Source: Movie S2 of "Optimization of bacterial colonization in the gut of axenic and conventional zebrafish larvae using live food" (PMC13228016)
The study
The authors expose zebrafish larvae to fluorescent bacteria, with or without the ciliate Tetrahymena thermophila as live food and carrier, and test how exposure conditions affect gut colonization, using fluorescence microscopy and plate counts.

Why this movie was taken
It follows bacteria in the gut over hours, rather than in single snapshots. It shows a 7 days post-fertilization larva in side view, one panel, brightfield merged with red fluorescence. Red reports E. coli, which in this study carry an arabinose-inducible mCherry2 plasmid. The paper cautions that gut cells can absorb mCherry protein and stay fluorescent for hours, and that autofluorescence can occur outside the gut. In the general protocol, larvae are embedded in agarose and imaged on an inverted epifluorescence microscope (5× objective). Frames are 15 min apart; the caption says 8 hours in total, although the file has 28 frames. No clock or scale bar is visible. The fish line, and whether this larva was axenic, are not stated for this movie.

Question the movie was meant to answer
Where in the gut is the bacterial fluorescence, and does its distribution change over several hours?

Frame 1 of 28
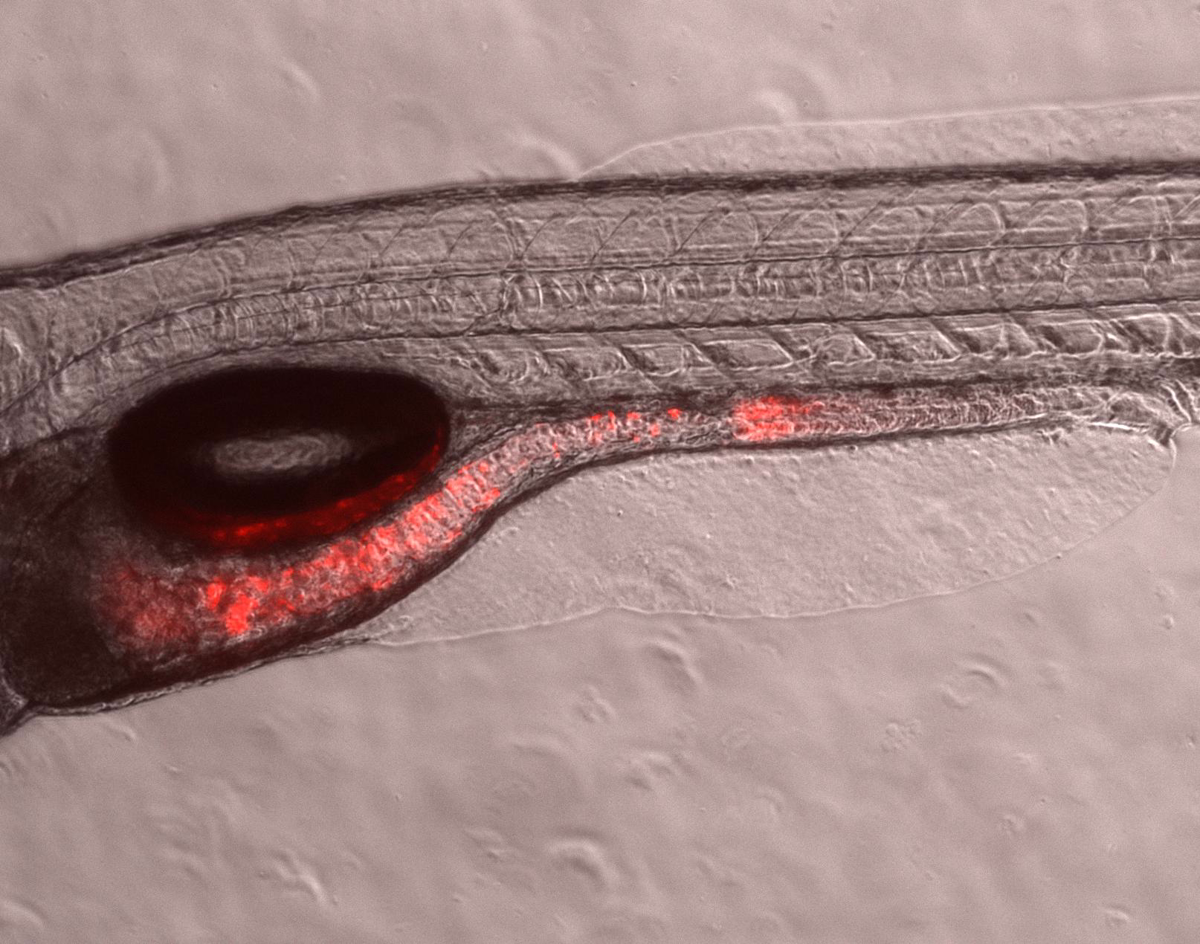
The gut of this 7-day larva is a tube open at both ends: a wide, folded intestinal bulb below the gas-filled swim bladder narrows into the mid-intestine, then the distal intestine, which ends at the vent behind the ventral fin fold. In larvae generally, contractions mix the bulb's contents and push material toward the vent, so bacteria persist only if retention and growth offset expulsion. The movie tests where E. coli mCherry2 sits and whether it moves or is lost over hours. Frames 15 minutes apart will show net redistribution, not individual contractions.

At the start, the larva already carries a heavy load of mCherry2 signal. It fills much of the bulb, with bright clumps anteriorly and a striped pattern farther back where it lies among or along the epithelial folds. The signal breaks into discrete spots in the mid-intestine, then forms a compact block with an abrupt anterior edge, while the gut nearest the vent is almost unlabelled. That block could be packed bacteria, but it lies roughly where lysosome-rich enterocytes are known to absorb luminal protein, so it may be mCherry inside host cells. The glow along the swim bladder's lower wall is probably autofluorescence or gut light redirected at the gas surface, rather than bacteria.

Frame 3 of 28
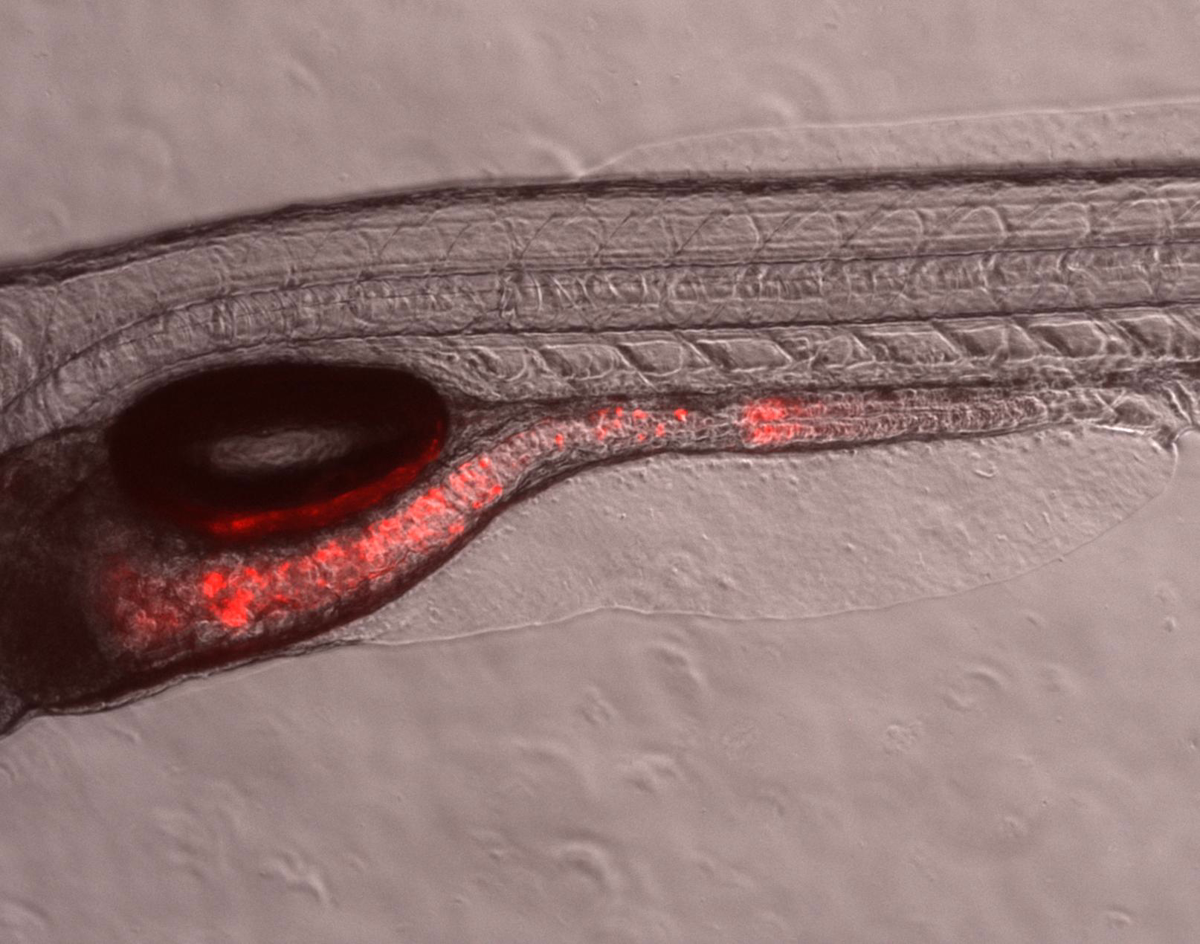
Over these 30 minutes the gut holds on to most of its mCherry2 signal, while its wall slides back and forth. In the bulb, the bright anterior clumps look more joined, and patches along the folds behind them change shape while the overall filled region stays the same. Mixing contractions probably shuffle the bacteria and luminal material there, although a small focus change or movement of the folds could also alter the patches, so this is not evidence of growth.

Farther back, the mid-intestinal spots keep the same order and nearly the same spacing. At 15 minutes they have moved slightly toward the head while the distal block has moved slightly toward the vent, so the gap between them widens by nearly half. By 30 minutes the gap has almost closed, and both sit a little nearer the vent than at the start, while the vent and fin landmarks stay put. A gut tube that stretches and recoils explains this better than free contents flowing through it. Signal attached to or inside the epithelium would behave this way, which modestly favours absorbed mCherry in the block, but a stationary bacterial plug remains possible. No bright mass reaches the vent, so these frames show no bulk expulsion.

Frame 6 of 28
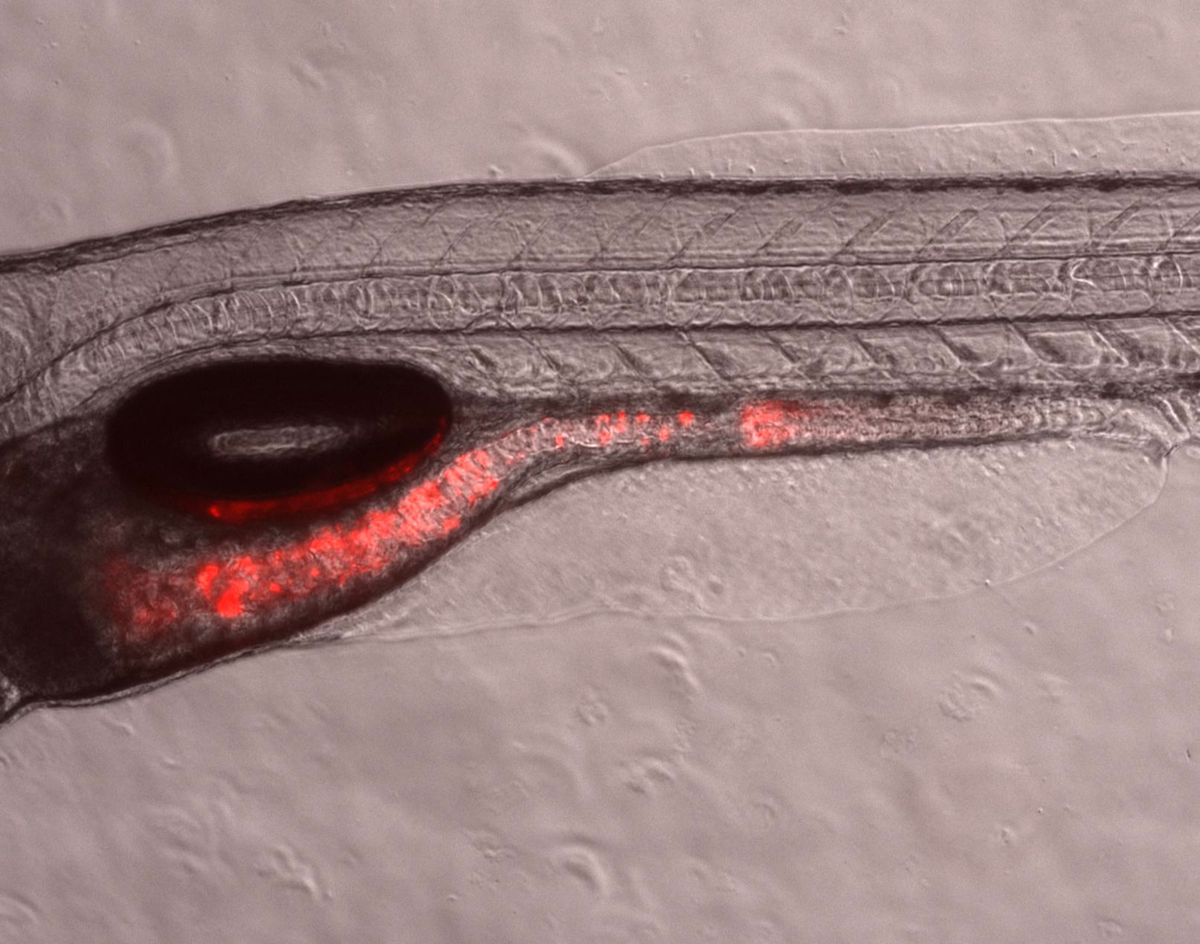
Over these 45 minutes the gut keeps its mCherry2 pattern nearly intact, with no sign of net transport or bulk expulsion. The mid-intestinal spots and the distal block move slightly toward the head and then back, keeping their order, and the rear of the swim bladder moves with them. The earlier vent-ward shift was therefore probably reversible movement of the gut and its neighbours, not transit.

In the anterior bulb, the same bright clumps persist at nearly the same site, as expected if the bacteria are aggregated or held in mucus or digesta, although fluorescence alone cannot show they are alive. The signal behind them looks more continuous but no stronger overall. The muscle segments also look different, so a slight roll of the larva or focus change probably explains this, and it gives no sign of growth.

The distal block first shows signal on both sides of the lumen, then a more uniform patch. This fits labelled gut wall viewed at a different depth, but does not rule out bacteria against the wall.

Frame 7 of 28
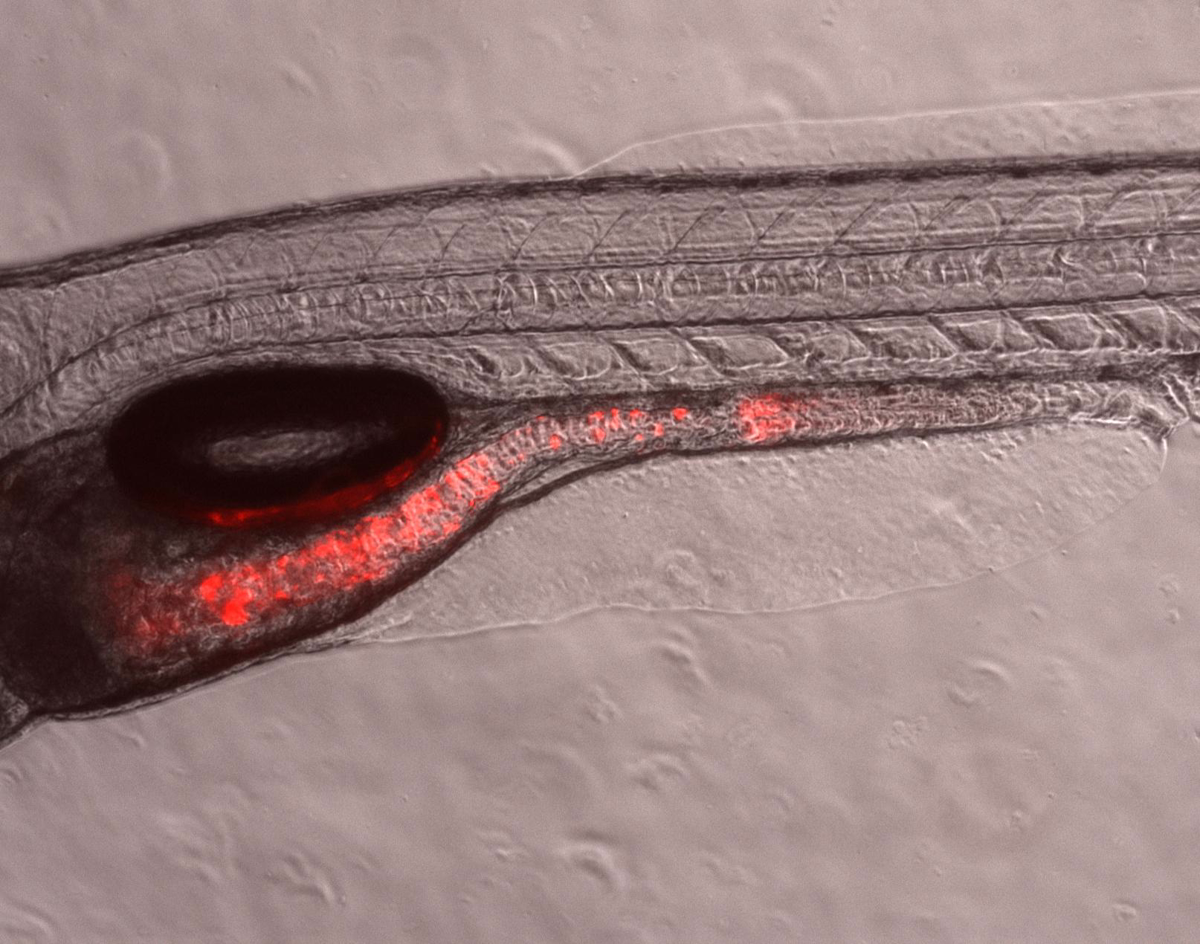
The larva tilts slightly as a whole in these 15 minutes, while its gut keeps the same mCherry2 distribution. The head end dips and the tail rises, carrying the swim bladder, gut and vent together. A body twitch or a shift in the mounting could do this, and the frames cannot tell which. The mid-intestinal spots keep their order and spacing, and the distal block holds its place relative to spots and vent, so there is again no net transit. The anterior bulb clumps also persist.

The signal in the rear bulb now reads more clearly as bands across the gut, matching the epithelial folds. The muscle segments and gut folds also look different, so a changed viewing depth probably explains this rather than bacterial growth or movement.

The distal block looks patchier behind the same abrupt front edge and loses about a seventh of its signal, mostly from its dimmer rear part, while the spots and bulb hold theirs. Viewing depth could do this too, but so could local loss of mCherry by breakdown in host cells or by bacteria leaving unseen. The gut nearest the vent stays almost unlabelled, giving no sign of bulk expulsion.

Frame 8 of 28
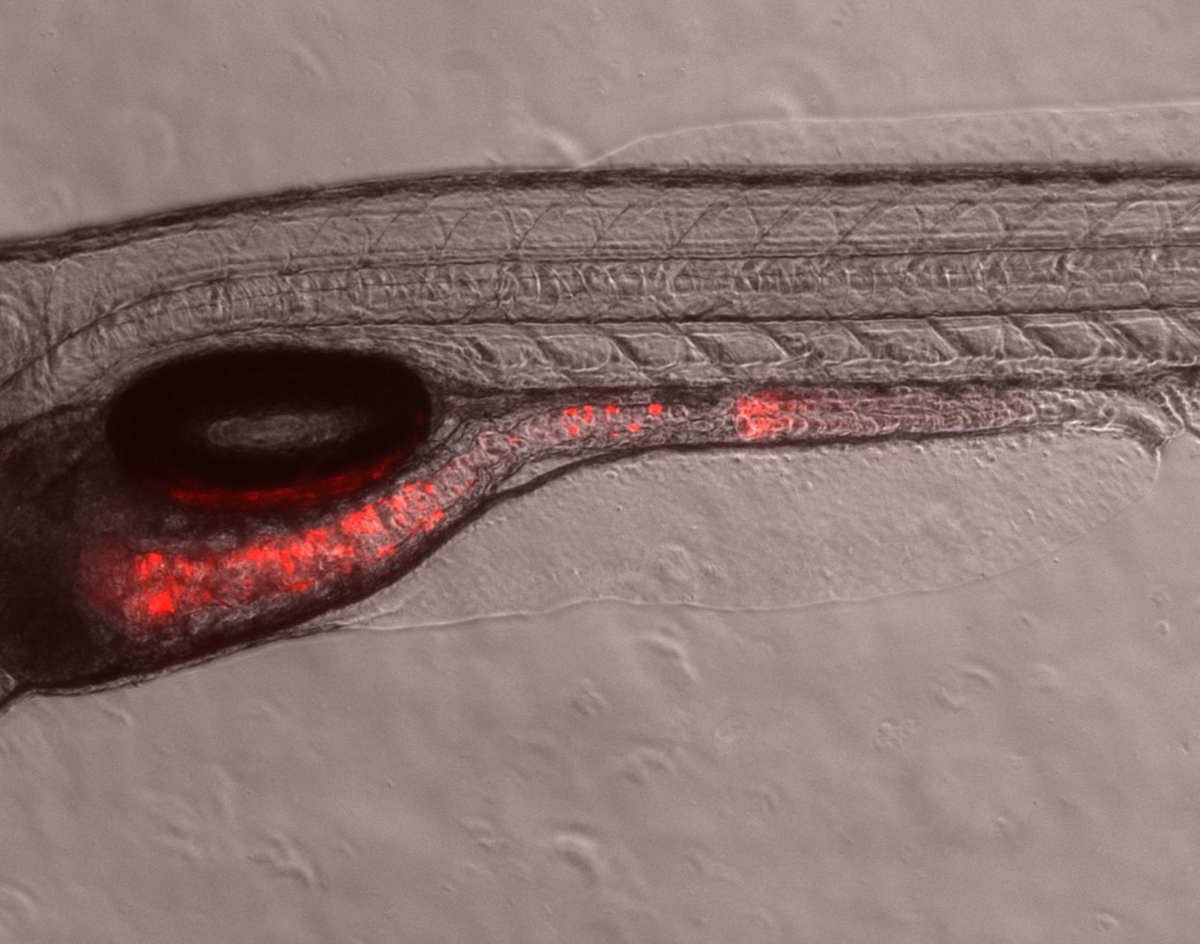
Over these 15 minutes the front of the gut shifts toward the head while the distal intestine stays almost still. The bulb's bright clumps move farthest, about a tenth of the visible body length or less, and the rear limit of its mCherry2 signal follows. The mid-intestinal spots move less and keep their order, and the distal block barely moves, so the gap between spots and block widens. This graded shift is too uneven for the larva simply tilting back, although its head end does rise again.

The bulb wall and folds probably slid or shortened headward, stretching the gut behind. Headward contractions, known in the larval anterior gut, may also have carried luminal bacteria; 15-minute sampling cannot separate the two. Either way, this is redistribution without expulsion.

The glow under the swim bladder also shifts headward more than the bladder itself, favouring redirected gut light over autofluorescence of its wall.

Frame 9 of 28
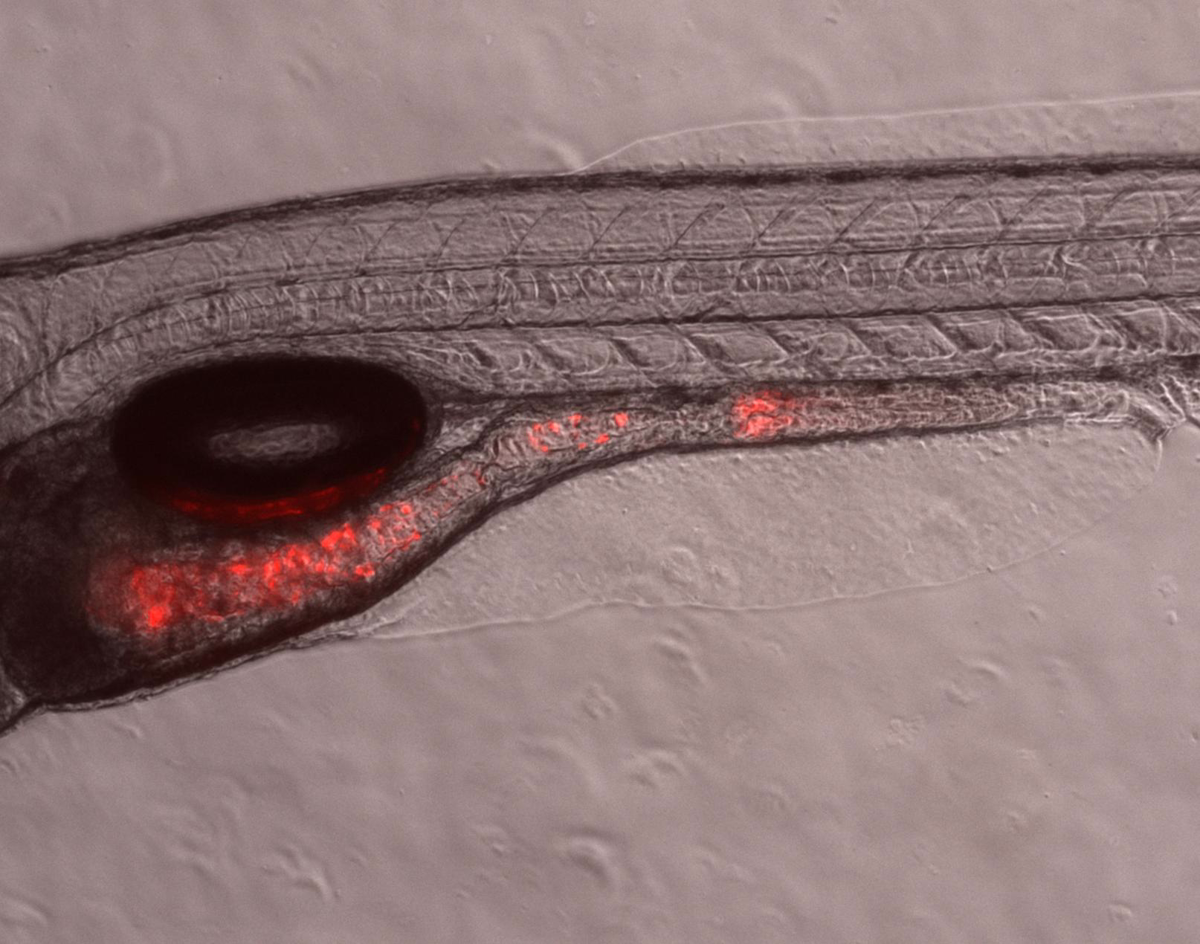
The gut's headward shift now extends farther back instead of reversing. The bright anterior clumps stay put beneath the swim bladder apart from dipping with the head, while the rear bulb signal moves headward and the mid-intestinal spots move about half as far again. The mCherry2-filled part of the bulb is therefore shorter, and the gap between the spots and the nearly fixed distal block widens to almost twice its size half an hour before.

The spots keep their order and spacing, which fits a stretch of gut wall sliding as a unit, carrying attached or absorbed signal, better than loose bacteria being swept along. They lagged behind the bulb in the previous 15 minutes and now catch up, as expected if the intestine between was stretched and is now recoiling headward. Gut muscle probably holds the rear bulb shortened and pulls on the intestine behind it. Single strong contractions in larval gut muscle last about 10 to 106 seconds (PMC8821699), so one alone would not hold this posture. Slow relaxation elsewhere could do the same.

The signal in the bulb, spots and distal block dims together, so tilt or viewing depth probably contributes, and the patchier rear bulb does not show loss. No mass reaches the vent.

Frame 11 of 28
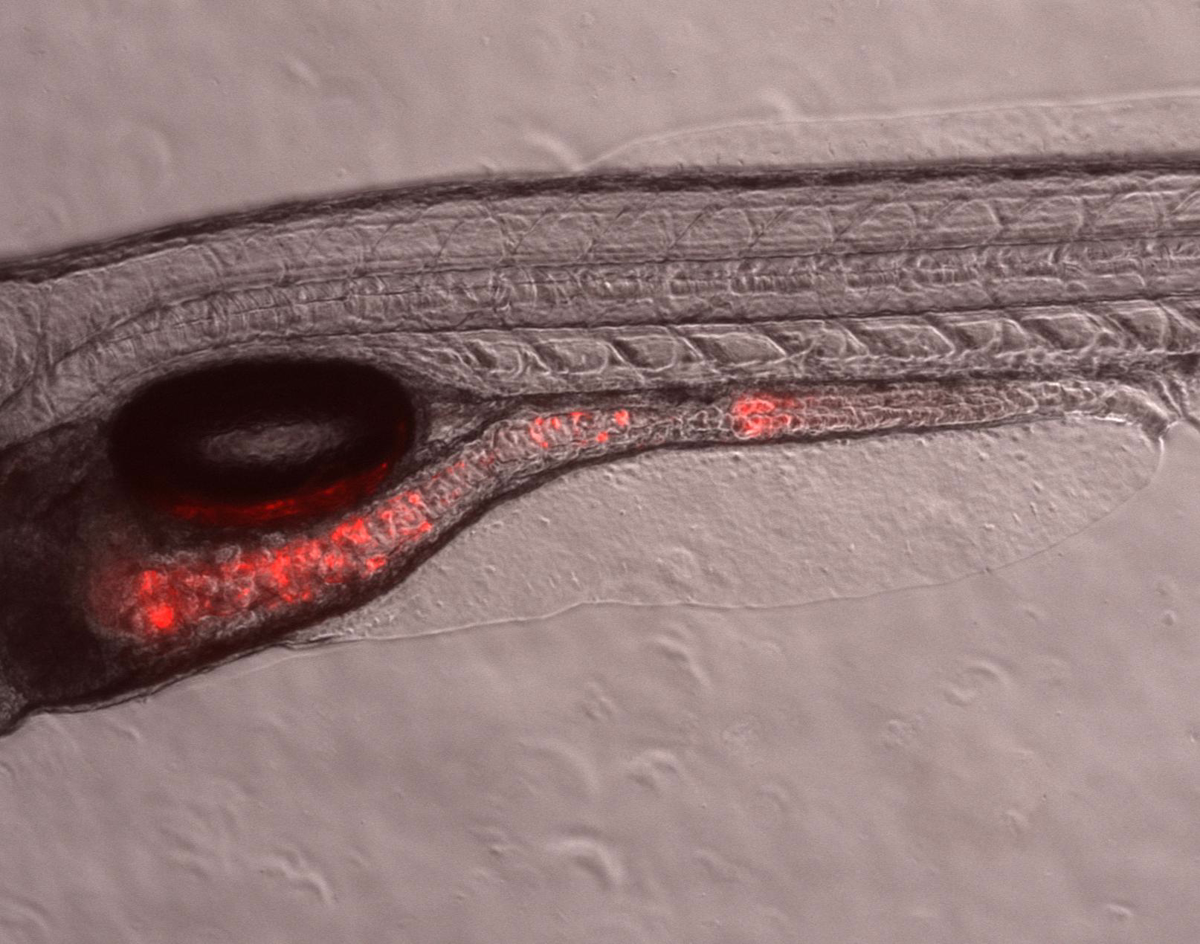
The gut holds its shortened posture over these 30 minutes, with its headward shift halted and only slight give. The bright anterior clumps and the rear bulb signal both ease a little toward the vent. The mid-intestinal spots move slightly headward, then return by the end, in the same order, while the distal block keeps its place. The larger shift has therefore not reversed, so sustained muscle tone or a settled gut position explains it better than one brief contraction.

The back end of the swim bladder moves headward as the rear bulb eases the other way, so the bladder is not simply dragging the gut. Its slightly shorter outline could be a small body roll or gas loss.

In the bulb, mCherry2 now outlines rounded unlabelled areas more clearly, as expected if bacteria or luminal material lie between epithelial folds. The muscle segments also look different, so altered viewing depth probably accounts for this sharpness and the more compact anterior clump, rather than growth. No mass reaches the vent.

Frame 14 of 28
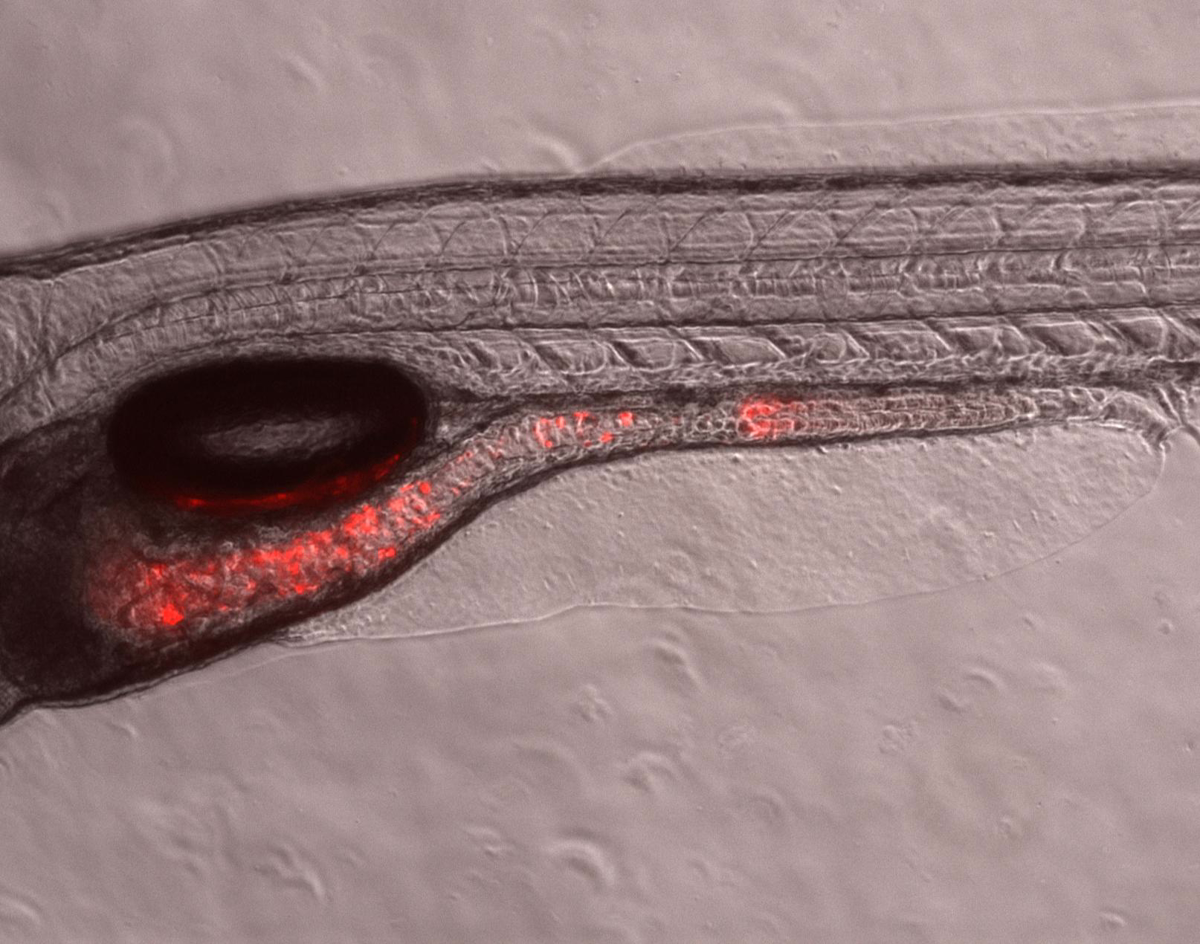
The gut gives back a little of its headward shift over these 45 minutes, while keeping its overall mCherry2 distribution. The remaining anterior clump and the rear bulb signal ease slightly toward the vent. The mid-intestinal spots and distal block move less, with the spots in the same order. This graded movement fits slow, partial relaxation of the bulb wall rather than bacteria travelling downstream.

Within the bulb, the upper anterior clump fades early and only a small bright focus persists below it, while the signal behind stays broad and patchy. Bacterial aggregates may be breaking up and mixing into nearby contents, but a clump turning out of focus would look similar, so this is not evidence of killing or loss.

The swim bladder's outline lengthens again in the last 15 minutes, making the gas loss suggested earlier unlikely; a small roll fits better. The distal block keeps its abrupt front, now as a rounded rim, which modestly favours labelled wall cells. No bulk expulsion is visible.

